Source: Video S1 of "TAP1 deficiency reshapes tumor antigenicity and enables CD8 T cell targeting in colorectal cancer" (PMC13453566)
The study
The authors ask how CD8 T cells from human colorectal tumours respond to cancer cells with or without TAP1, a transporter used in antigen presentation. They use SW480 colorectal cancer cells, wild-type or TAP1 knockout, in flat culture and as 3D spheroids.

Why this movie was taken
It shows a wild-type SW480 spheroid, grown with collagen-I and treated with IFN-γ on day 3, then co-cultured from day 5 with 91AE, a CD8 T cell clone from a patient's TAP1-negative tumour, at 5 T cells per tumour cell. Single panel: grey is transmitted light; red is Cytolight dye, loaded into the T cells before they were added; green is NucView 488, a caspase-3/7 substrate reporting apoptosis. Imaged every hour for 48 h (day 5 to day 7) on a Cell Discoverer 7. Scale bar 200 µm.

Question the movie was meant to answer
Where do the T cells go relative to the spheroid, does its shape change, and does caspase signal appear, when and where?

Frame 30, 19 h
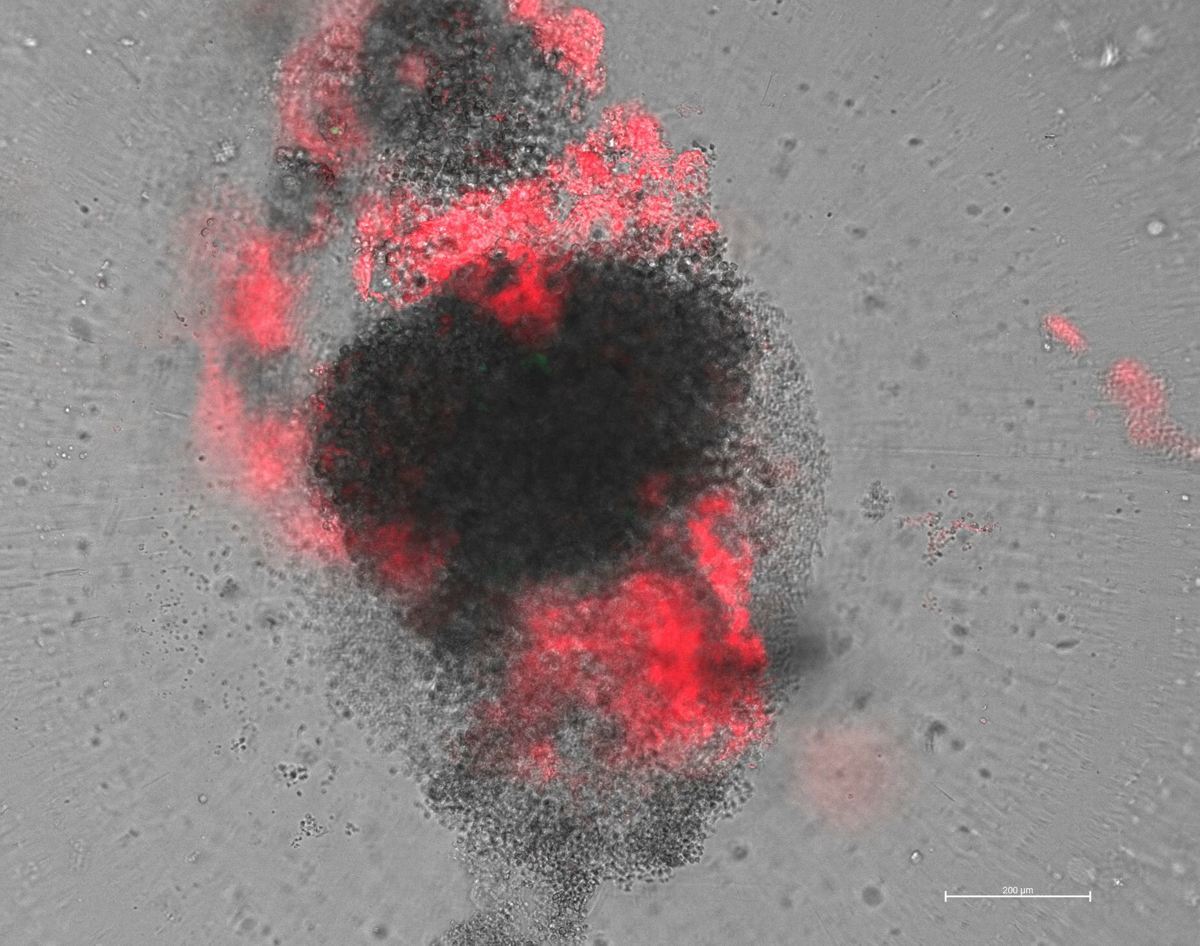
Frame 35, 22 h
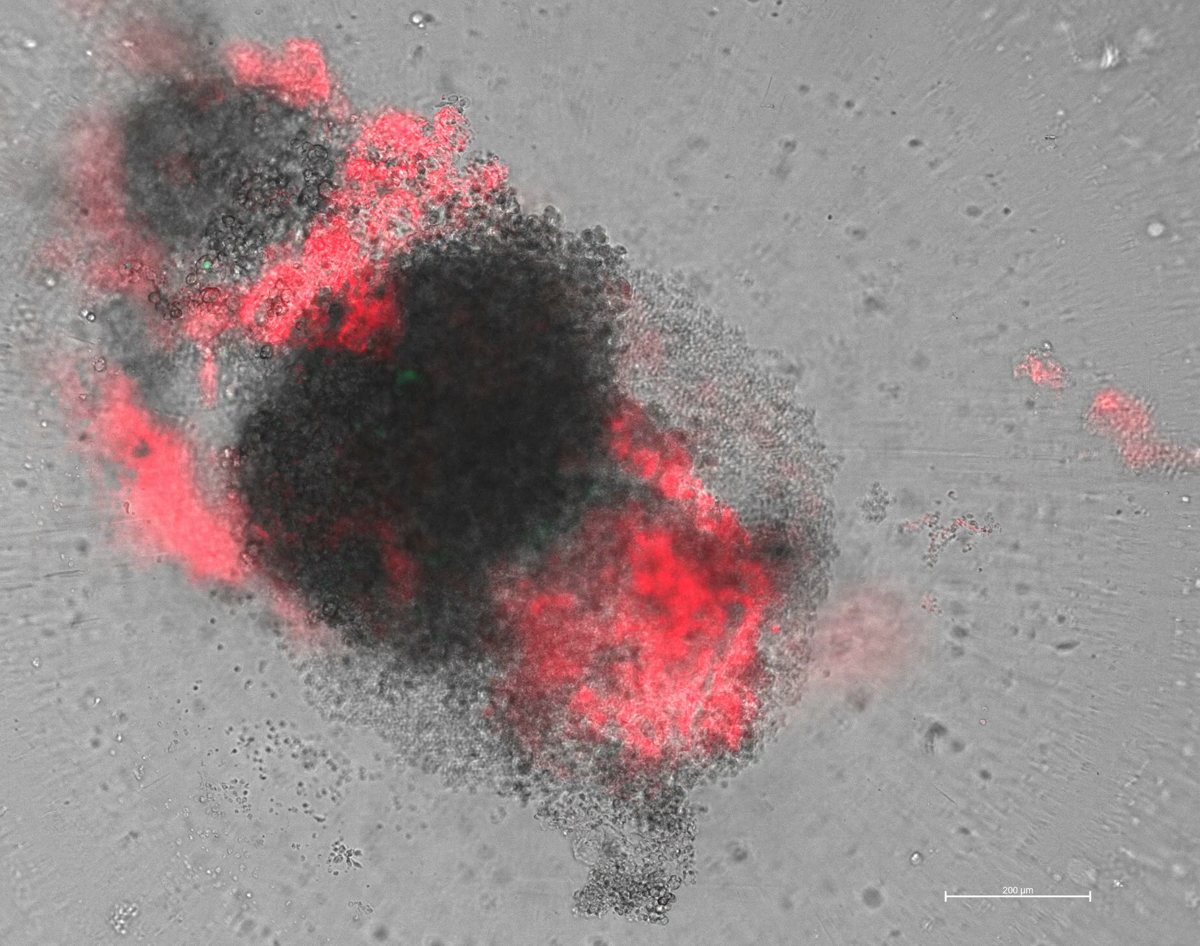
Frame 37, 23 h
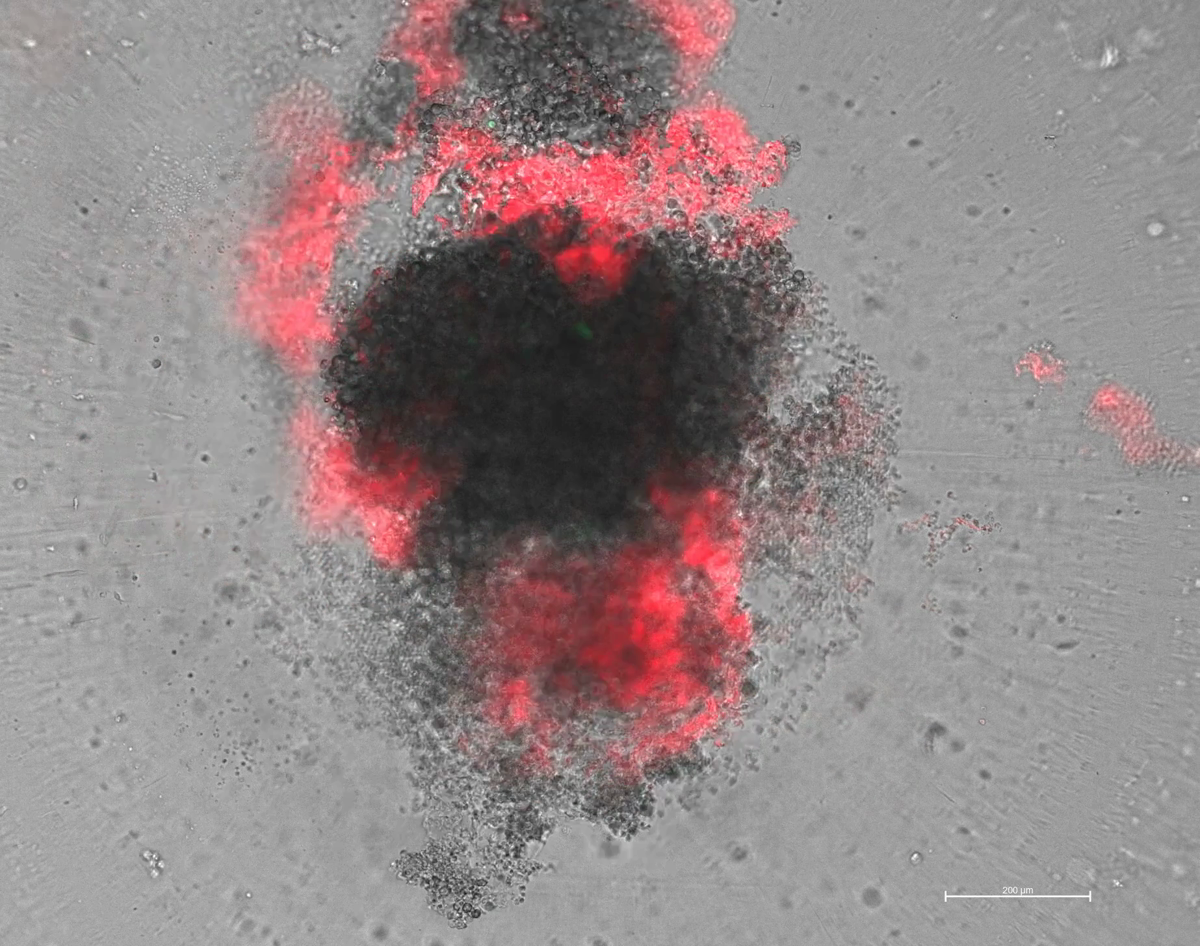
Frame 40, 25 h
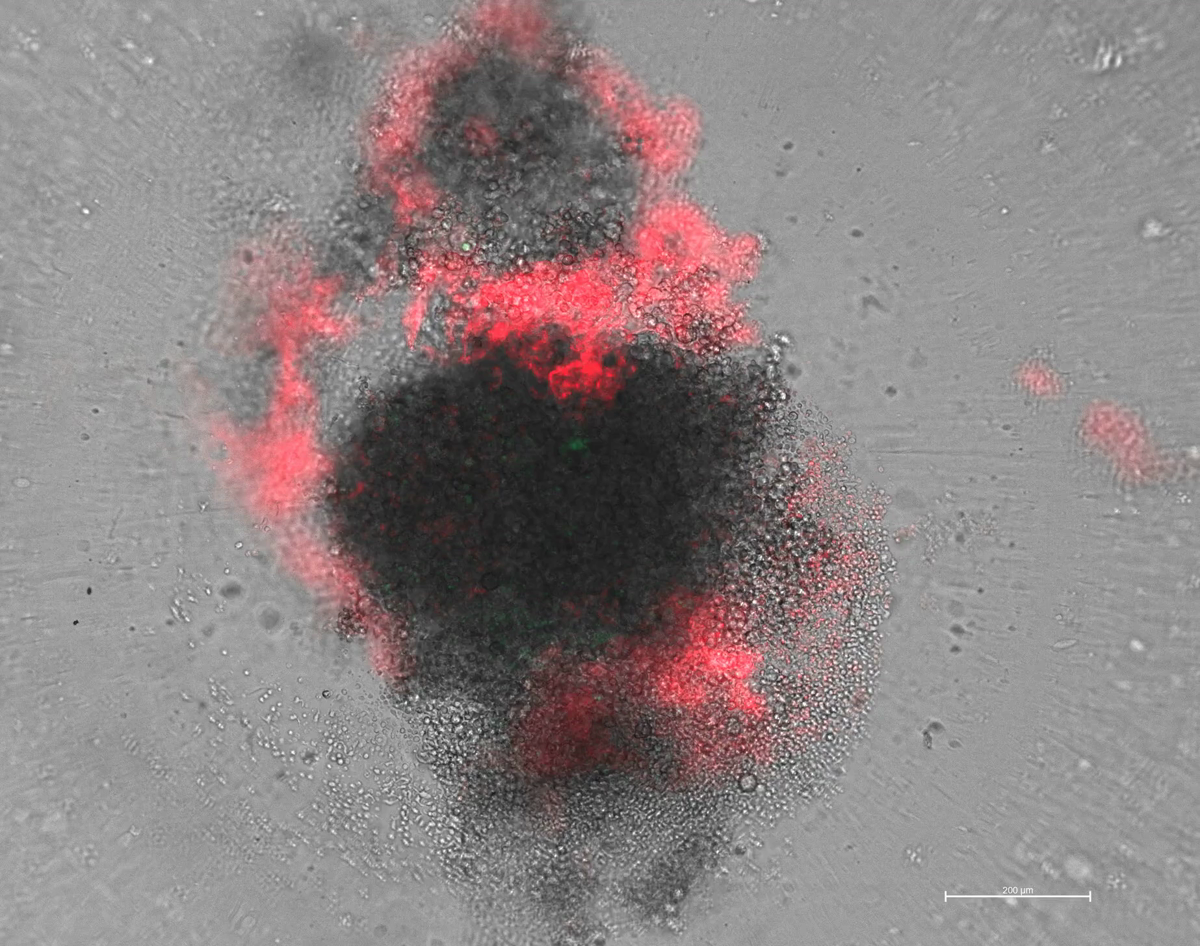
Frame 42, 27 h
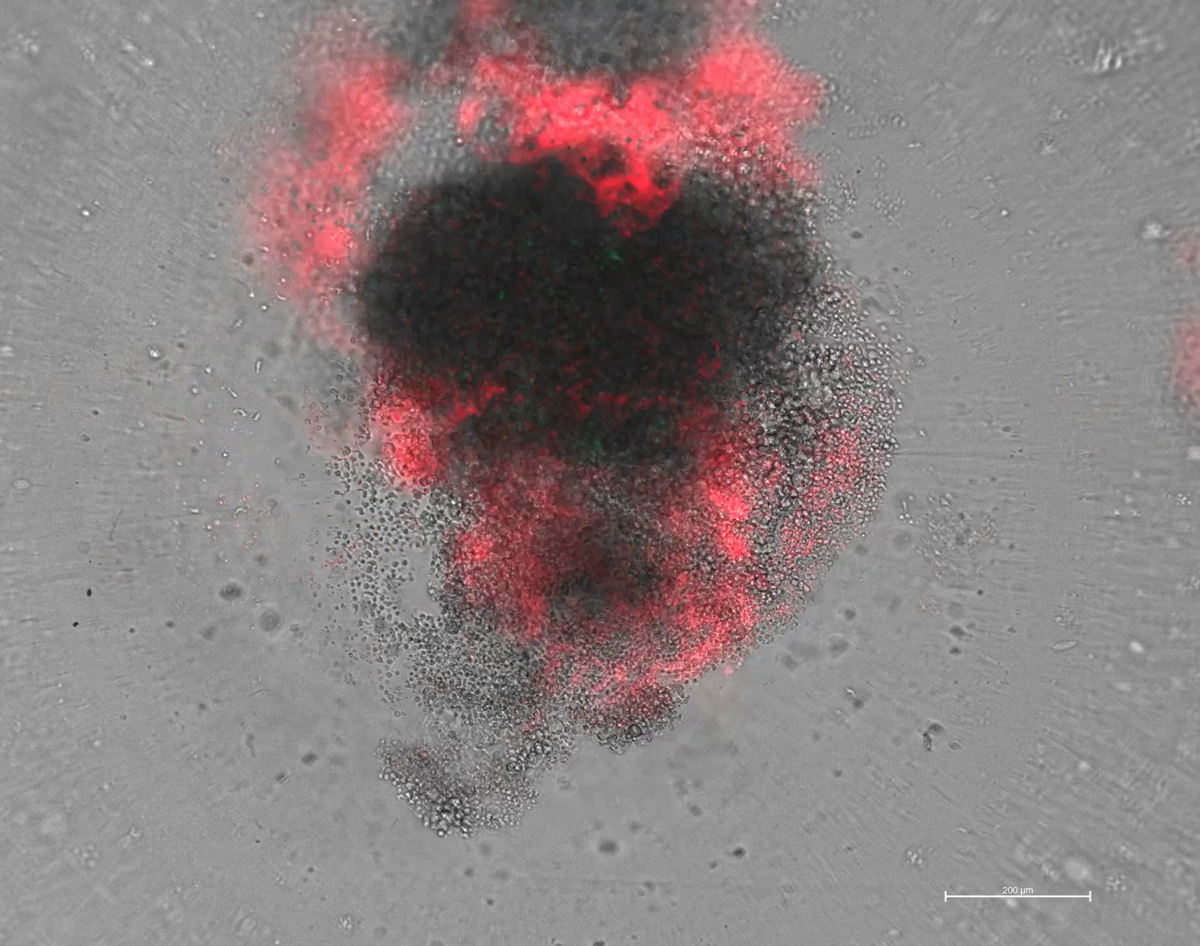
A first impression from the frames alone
T cell-bordered small tumour mass stays almost free of caspase signal while the larger spheroid becomes NucView-positive. Seen: from 19 h to 48 h Cytolight T cells border the smaller mass on several sides. It shows only about one or two NucView points, while the main spheroid accumulates many after 34 h. The smaller mass transmits more light, so death there should be easier to see. Inference: this is an internal comparison the notes did not use. If 91AE contact alone caused the late death, the smaller mass should show it too. Its absence favours a size-dependent cause in the spheroid, such as poor oxygen or nutrient supply where it is sandwiched between other masses. Heterogeneity in antigen or class I, or T cells that only look adjacent in projection, are alternatives. It weakens the reading that NucView near T cells reflects their killing.

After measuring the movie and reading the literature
Small tumour clump stays dark beside dying spheroid
In one well, a quarter-millimetre tumour clump with T cells beside it shows only isolated death-reporter spots while its half-millimetre neighbour slowly lights up; the paper's control without T cells also lights up, so T cells need not be the cause, but why the clump is spared is untested.

Untested first: this is one small mass beside one spheroid in one well. The cause of death, and whether T cells truly touch the small mass, cannot be tested from the file.

The contrast is real. The main spheroid, about 480 µm, rises in caspase reporter signal from 0.46 units at 19 h to 3.20 at 48 h. The small mass, about 235 by 260 µm, ends at 0.35. Rechecking 14 frames found a green spot inside it in one and at its edge in five, none in or beside it in the six sampled from 36 h on. So it is almost free of signal, as the reader said. At 48 h all 150 same-shaped windows inside the main spheroid held more green. Half the main's signal, pasted in, would have been seen then; a quarter might not, and recovery was poor in one frame, 72. The loose apron of cells is dark too.

Does this weaken the T cell reading? Partly. In Video S2, where the clone kills knockout cells, three small lobes could be measured at the start. Two were faint (0.35 and 0.13 against 3.61 in the main), showing that small masses can lag. The third, beside the T cell band, was already at 2.12 and soon matched the main. This went against my first draft and gives the reader's logic some support: a small mass touched by killing T cells can light up. Three attached lobes in one well are thin evidence.

The stronger evidence is the paper's own control. The wild-type spheroid given IFN-γ without T cells becomes speckled green, and the plotted signal rises alike at all four T cell doses. The reader's preferred cause, size or hypoxia alone, fits less well: wild-type spheroids without IFN-γ show little or no green in four of four rows, and the depth pattern here is mixed. Published colorectal spheroids do show cleaved caspase-3 only above about 500 µm. A background death needing both IFN-γ and size is therefore plausible, but inferred.

The paper plots the T-cell-independent rise, while its text says apoptosis was induced only in knockout spheroids; it does not discuss satellites. One caution: by eye this movie matches none of the five published stills for its stated condition, so that condition is unconfirmed.

Verdict: observation confirmed; 'not T cell contact alone' probable and mostly answered by the paper's control; size as the cause unproven. Low interest.

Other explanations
1. Size-dependent oxygen or nutrient stress without IFN-γ (about 10%). For: colorectal spheroids show cleaved caspase-3 above 500 µm, none at 300-350 µm (PMC5352092); a second green rise deep inside the main at 90-130 px (3.68). Against: no-IFN-γ WT dark; the highest value is 15-30 px inside the edge (4.36). Scatter hides the true core.
2. Optics alone, equal death per cell (about 10%). For: thinner, defocused; frame 72 paste recovery poor. Against: half-strength paste visible at 48 h (1.5-1.9 versus 0.35); isolated spots visible when in focus.
3. Local 91AE killing of the main only (about 10%). For: at 48 h green is higher within 40 px of T cell bands (3.7-4.0) than beyond (2.6-2.8), same direction in frames 67 and 70. Against: frame 72 breaks the order (2.13 within 20 px); the small mass also has bands; the 0:1 control rises equally.
4. T cells adjacent only in projection (not exclusive): untestable in one plane.
5. Antigen or HLA-I heterogeneity (about 5%): untestable here; paper says HLA-I rises on all cells.
6. Display masking by bright grey: rejected.

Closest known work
Nearest: PMC5352092 (opened by passages): HT29 spheroids, cleaved caspase-3 only above 500 µm, undetectable at 300-350 µm and below. Same size contrast; differs: no T cells, no IFN-γ, fixed sections, separate ages. Left as new: live, same-well pair of sizes sharing cytokine and T cells, n = 1. PMC8771540 (opened by passages): live caspase-3 in colorectal organoids with T cells; killing set by antigen level. PMC6417026 (opened by passages): HT29 spheroids and immune cells, live caspase-3/7 with spheroid-alone movie; IFN-γ blockade lowers death. Abstract openings only: PMC4969639 (IFN-γ apoptosis in head and neck lines), PMC11994596 (IFN-γ death in enteroids).

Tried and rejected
My own first claim that a small lobe always looks dark during real killing: came out against me in 1 of 3 lobes, the T cell-adjacent one, withdrawn. 'Zero green pixels': corrected, spots found in 1 of 14 frames inside and 5 of 14 at the edge. Masking by bright grey: rejected. Blur and compression: rejected at full and half strength at 48 h, not at quarter strength nor securely in frame 72. Central pattern: mixed depth profile. T cell proximity: inconsistent over 4 frames.

